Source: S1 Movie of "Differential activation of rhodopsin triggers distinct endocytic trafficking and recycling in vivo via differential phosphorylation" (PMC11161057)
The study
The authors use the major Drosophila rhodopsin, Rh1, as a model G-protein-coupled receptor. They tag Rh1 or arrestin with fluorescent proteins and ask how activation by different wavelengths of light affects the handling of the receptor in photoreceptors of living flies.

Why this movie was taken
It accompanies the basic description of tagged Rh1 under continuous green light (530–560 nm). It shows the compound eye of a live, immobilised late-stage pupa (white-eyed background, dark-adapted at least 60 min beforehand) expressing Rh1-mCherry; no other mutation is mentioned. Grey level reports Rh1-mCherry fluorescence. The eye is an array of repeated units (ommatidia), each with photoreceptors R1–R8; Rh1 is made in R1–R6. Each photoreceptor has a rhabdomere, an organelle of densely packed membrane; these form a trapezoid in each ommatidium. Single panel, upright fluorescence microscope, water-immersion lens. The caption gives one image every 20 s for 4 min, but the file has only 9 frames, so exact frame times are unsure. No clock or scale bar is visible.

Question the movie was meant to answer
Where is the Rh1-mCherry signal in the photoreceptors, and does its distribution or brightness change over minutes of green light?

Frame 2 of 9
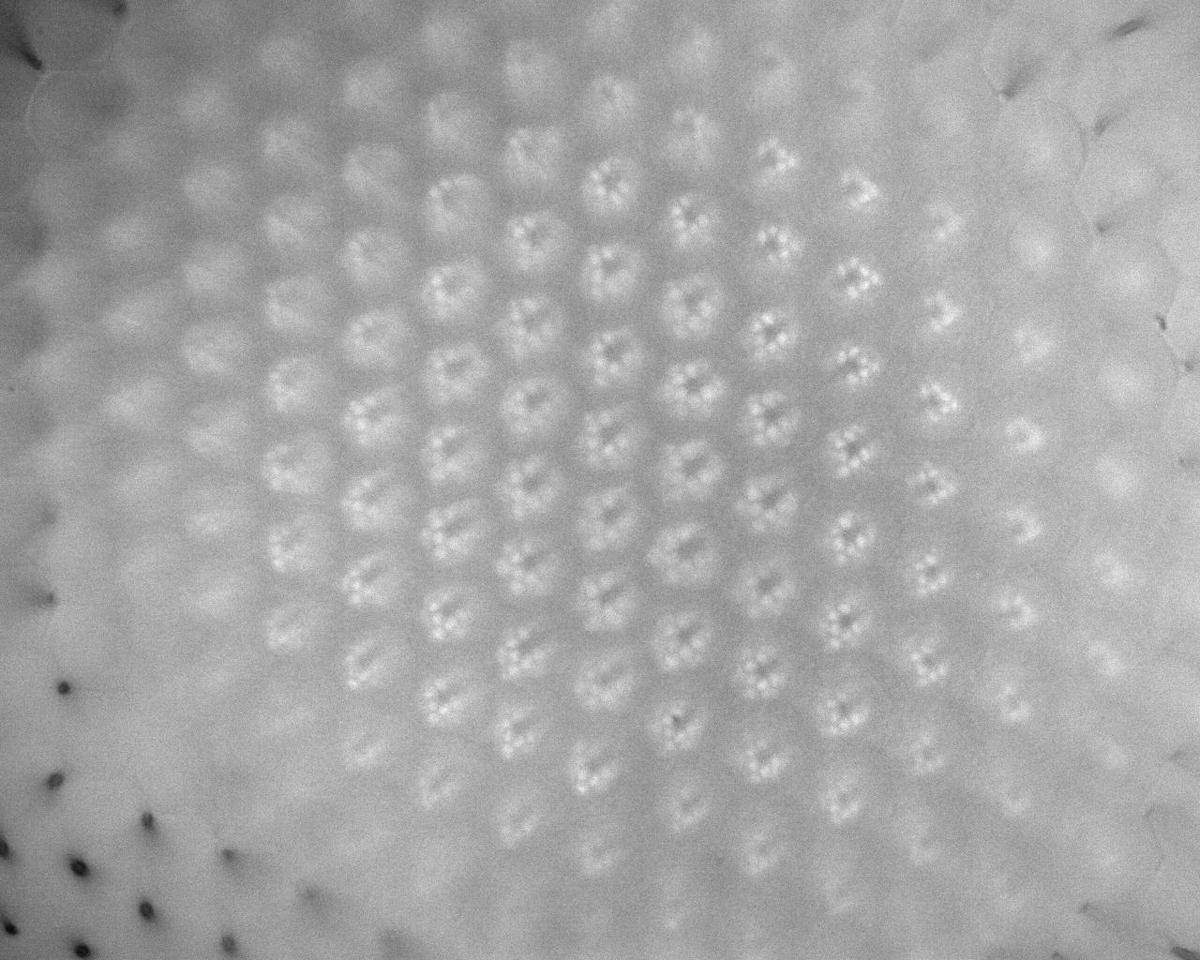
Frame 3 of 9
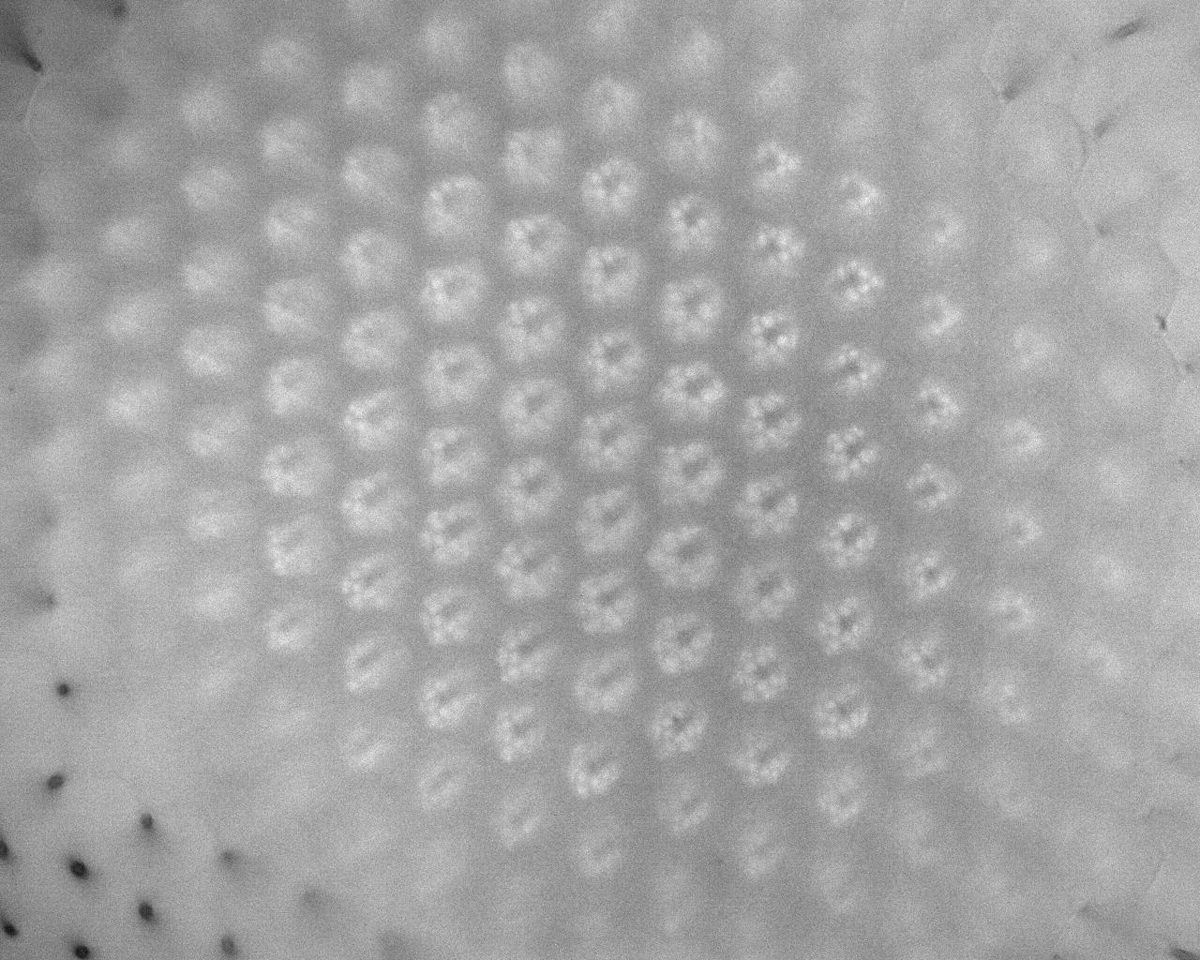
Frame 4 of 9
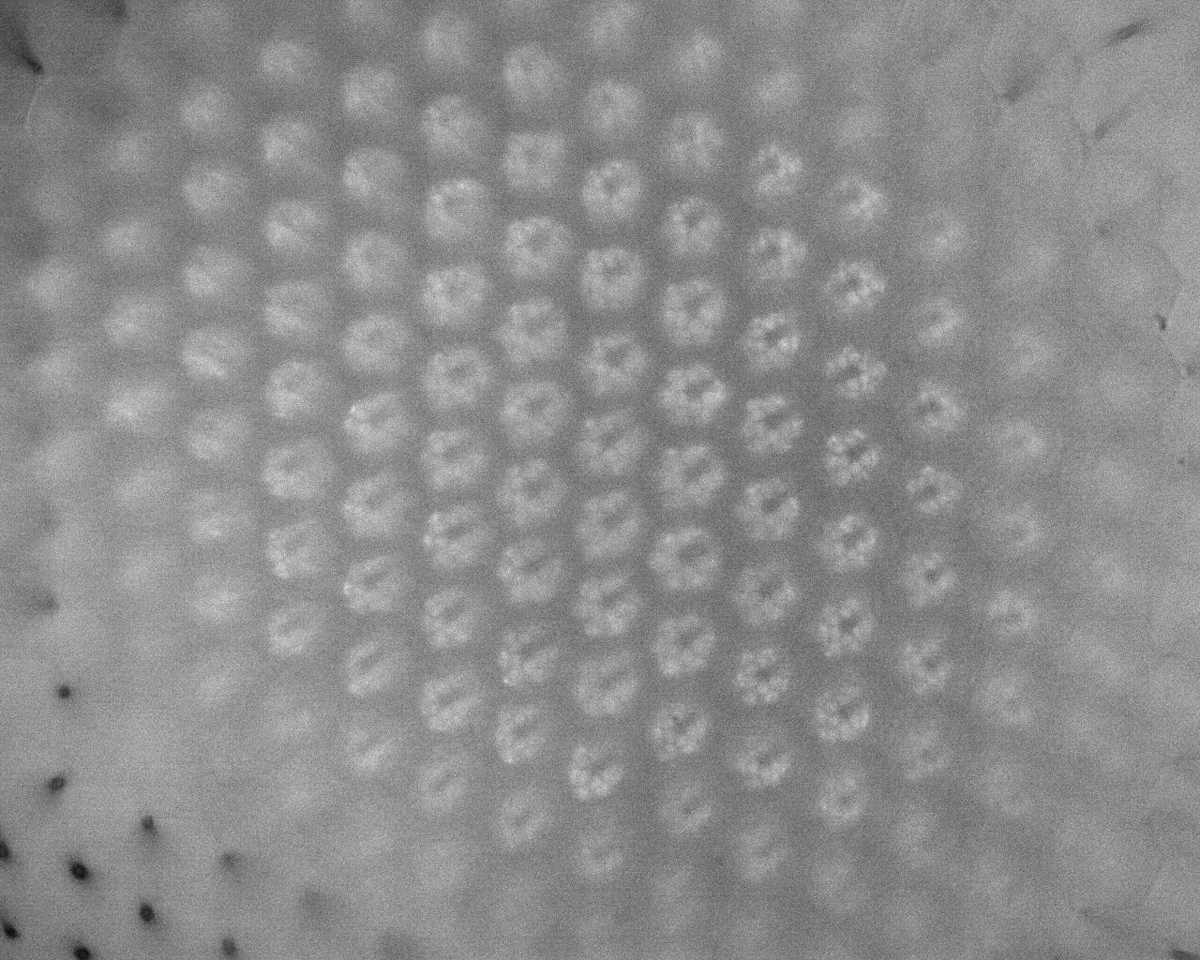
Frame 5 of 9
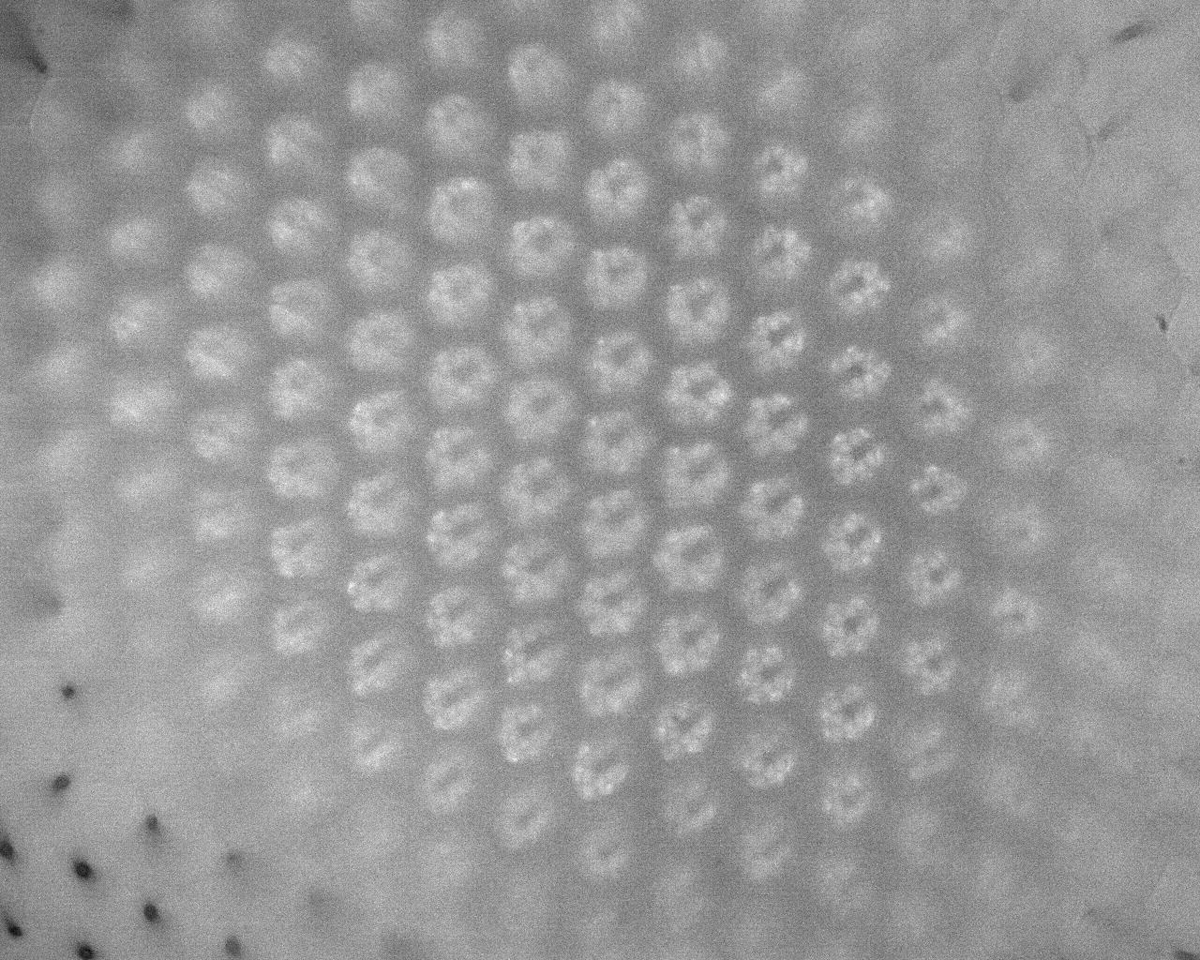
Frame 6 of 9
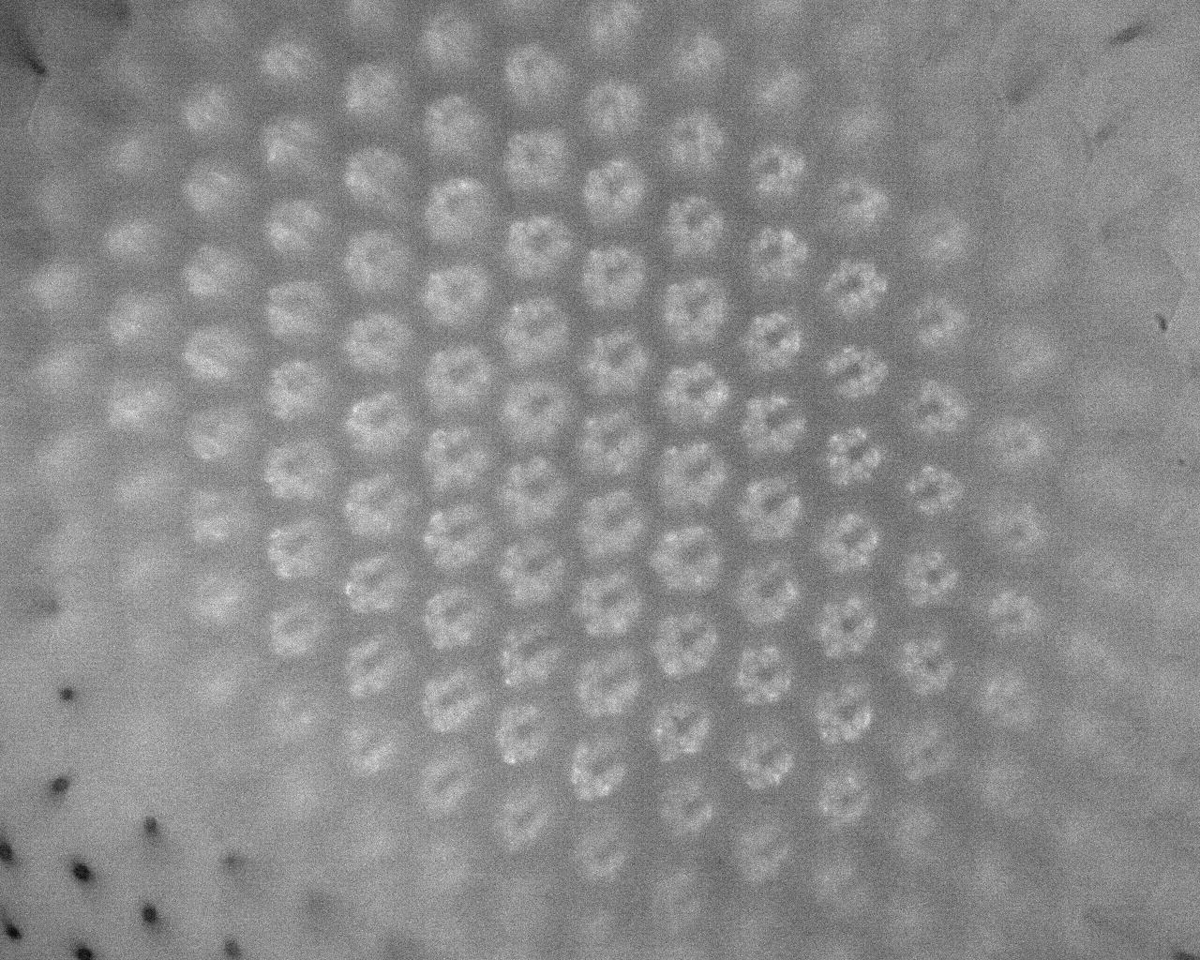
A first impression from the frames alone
Discrete spots become visible within a few frames and then stay in fixed places within their ommatidia. Faint spots are present by frame 2, are found in nearly all central ommatidia by frames 4–5, and travel with their ommatidia to frame 8. They could be endosomes filling with Rh1. They do not visibly move, fuse or grow steadily, so they may instead be compartments that existed beforehand. From established knowledge, mCherry survives in acidic compartments, and late pupae are still making Rh1, so lysosomes, multivesicular bodies or secretory compartments could hold signal before the light came on.

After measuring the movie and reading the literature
Rhodopsin spots emerge and hold their places
Small spots of tagged rhodopsin at the edges of fly photoreceptor clusters gradually become visible under green light and mostly stay put, but the picture is also being rescaled from frame to frame, so this one movie cannot show whether light filled the spots or partly uncovered them.

First, what cannot be tested: this is one movie of one pupa, with no compartment marker, no unexposed or tag-free eye, no second movie and no raw intensities. Whether the spots filled with Rh1 during the movie is therefore not shown.

In the dark, Rh1 sits in the rhabdomeres of late-pupal photoreceptors. Under green light that pattern fades and small puncta become visible, many towards the ommatidial rim. The first reader saw them correctly: they occur in 58 of 58 tracked central ommatidia and hold up in frames not used to find them. Their pattern belongs to each ommatidium; correlation between late frames is about 0.6, against 0.02 when ommatidia are shuffled. Of 187 spots in frames 4-6, 125 are found again within 3 px in frames 7-9, against 8% at matched positions. So about two thirds stay put; a third were not re-found, and fusion or small movements cannot be judged.

Onset is gradual. Of 173 later spot sites, 19 have a peak in frame 1, 24 in frame 2, 61 in frame 4 and 118 in frame 6, with controls at 4-8%. 'Present by frame 2' holds for a minority. Displayed contrast rises to about frame 6 and then levels off.

The caution is display scaling. Pixel noise rises fourfold, so gain very probably rose, but my attempts to measure it disagree, and I do not claim absolute brightness. Injecting the late spot into frame 1 shows what is at stake: unchanged spots would be ruled out if gain rose less than about sixfold, and would match the data at about tenfold. What can be said is relative: the spots' share of ommatidial contrast rises threefold while the rhabdomeres' falls sixfold.

The likeliest biology remains internalised Rh1 in endosome-like vesicles. The authors say so of this movie and Figs 5B, 6A and 7A show similar puncta. Fixed dark adult eyes hold very few Rh1 vesicles, and light-exposed ones many, mostly Rab7-positive (PMC2633617), but that is another stage and time scale. Pre-existing compartments remain possible, at 20-25%.

One lead: the paper counts vesicles only for Arr1-GFP in blue light (Fig 3H). In its green-light mutant panels rim spots look weak in arr1, shi and rdgA although rhabdomeres fade equally; these are single, unequally scaled panels, and one wild-type panel is diffuse too.

Overall: real puncta, already described by the authors; onset timing, persistence and the scaling caveat are modest additions.

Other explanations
1. Pre-existing compartments uncovered as the rest dims (about 20-25%). The deciding test is only partly possible. Late spots injected into frame-1 controls at 1/2, 1/4, 1/6, 1/10, 1/15 strength give narrow signals 4.30, 2.17, 1.46, 0.89, 0.60 (each ±0.14); the real sites give 0.89±0.15, controls 0.03. So unchanged spots are ruled out if display gain rose less than about sixfold, and are allowed at roughly 8-15-fold; the gain is not known well enough. Against: it needs spots to escape the dimming of everything else; frame-1 values do not predict late strength (Spearman -0.03; weak at this signal); the averaged frame-1 excess is broad. Pre-existing endosomes that then receive Rh1 are a hybrid and not excluded.
2. Focus drift (about 7%). Fine/coarse ratio of landmarks rises, though noise alone does that; the in-focus zone's centroid shifts by about 25 px, and inspection of the curved eye shows no frame-1 zone with obvious rim spots (central crop).
3. Noise, camera pattern or compression (<2%). Same-ommatidium correlation in frames 4-9 is 0.56-0.68 against 0.01-0.03 for shuffled ommatidia.
4. Autofluorescence alone (about 3%); no tag-free control.

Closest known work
Nearest: PMC11161057 (opened), same movie, already reports the vesicles. Left as new: the gradual onset per spot site, two-thirds positional persistence, and the display-scaling caveat.
PMC2633617 (opened): fixed adult eyes, few Rh1 vesicles in the dark, 7.5 per ommatidium after 24 h light, 69% Rab7-positive; differs in stage, tag, light and time.
PMC5125754 (passages opened): Rh1 vesicles increase with 12 h light, subsets Rab5/Rab7-positive; fixed.
PMC4004542 (passages opened): internalised Rh1 with Rab7/Lamp1; recycling; fixed.
PMC4732287 (passages opened): small Rh1 vesicles after 2.5 h light; fixed.
PMC4169462, PMC13034455 (abstracts from search only): reversible photoswitching of fluorescent proteins; mCherry dark states.

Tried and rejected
Noise-scaled spot counts fall over time (5.7 to 2.5 per ommatidium) because they include rhabdomeres and noise rises. Spots picked in frame 2 (98) mostly do not grow; these may include rhabdomere edges. Single-frame peak tracking hit the window edge in 38%. Gain-corrected brightness was withdrawn: the gain fit has unphysical offsets and did not survive re-estimation. The 16% chance level for peaks was replaced by measured control rates of 4-8%. A small mean outward offset (0.36±0.10 px) is not claimed as movement.

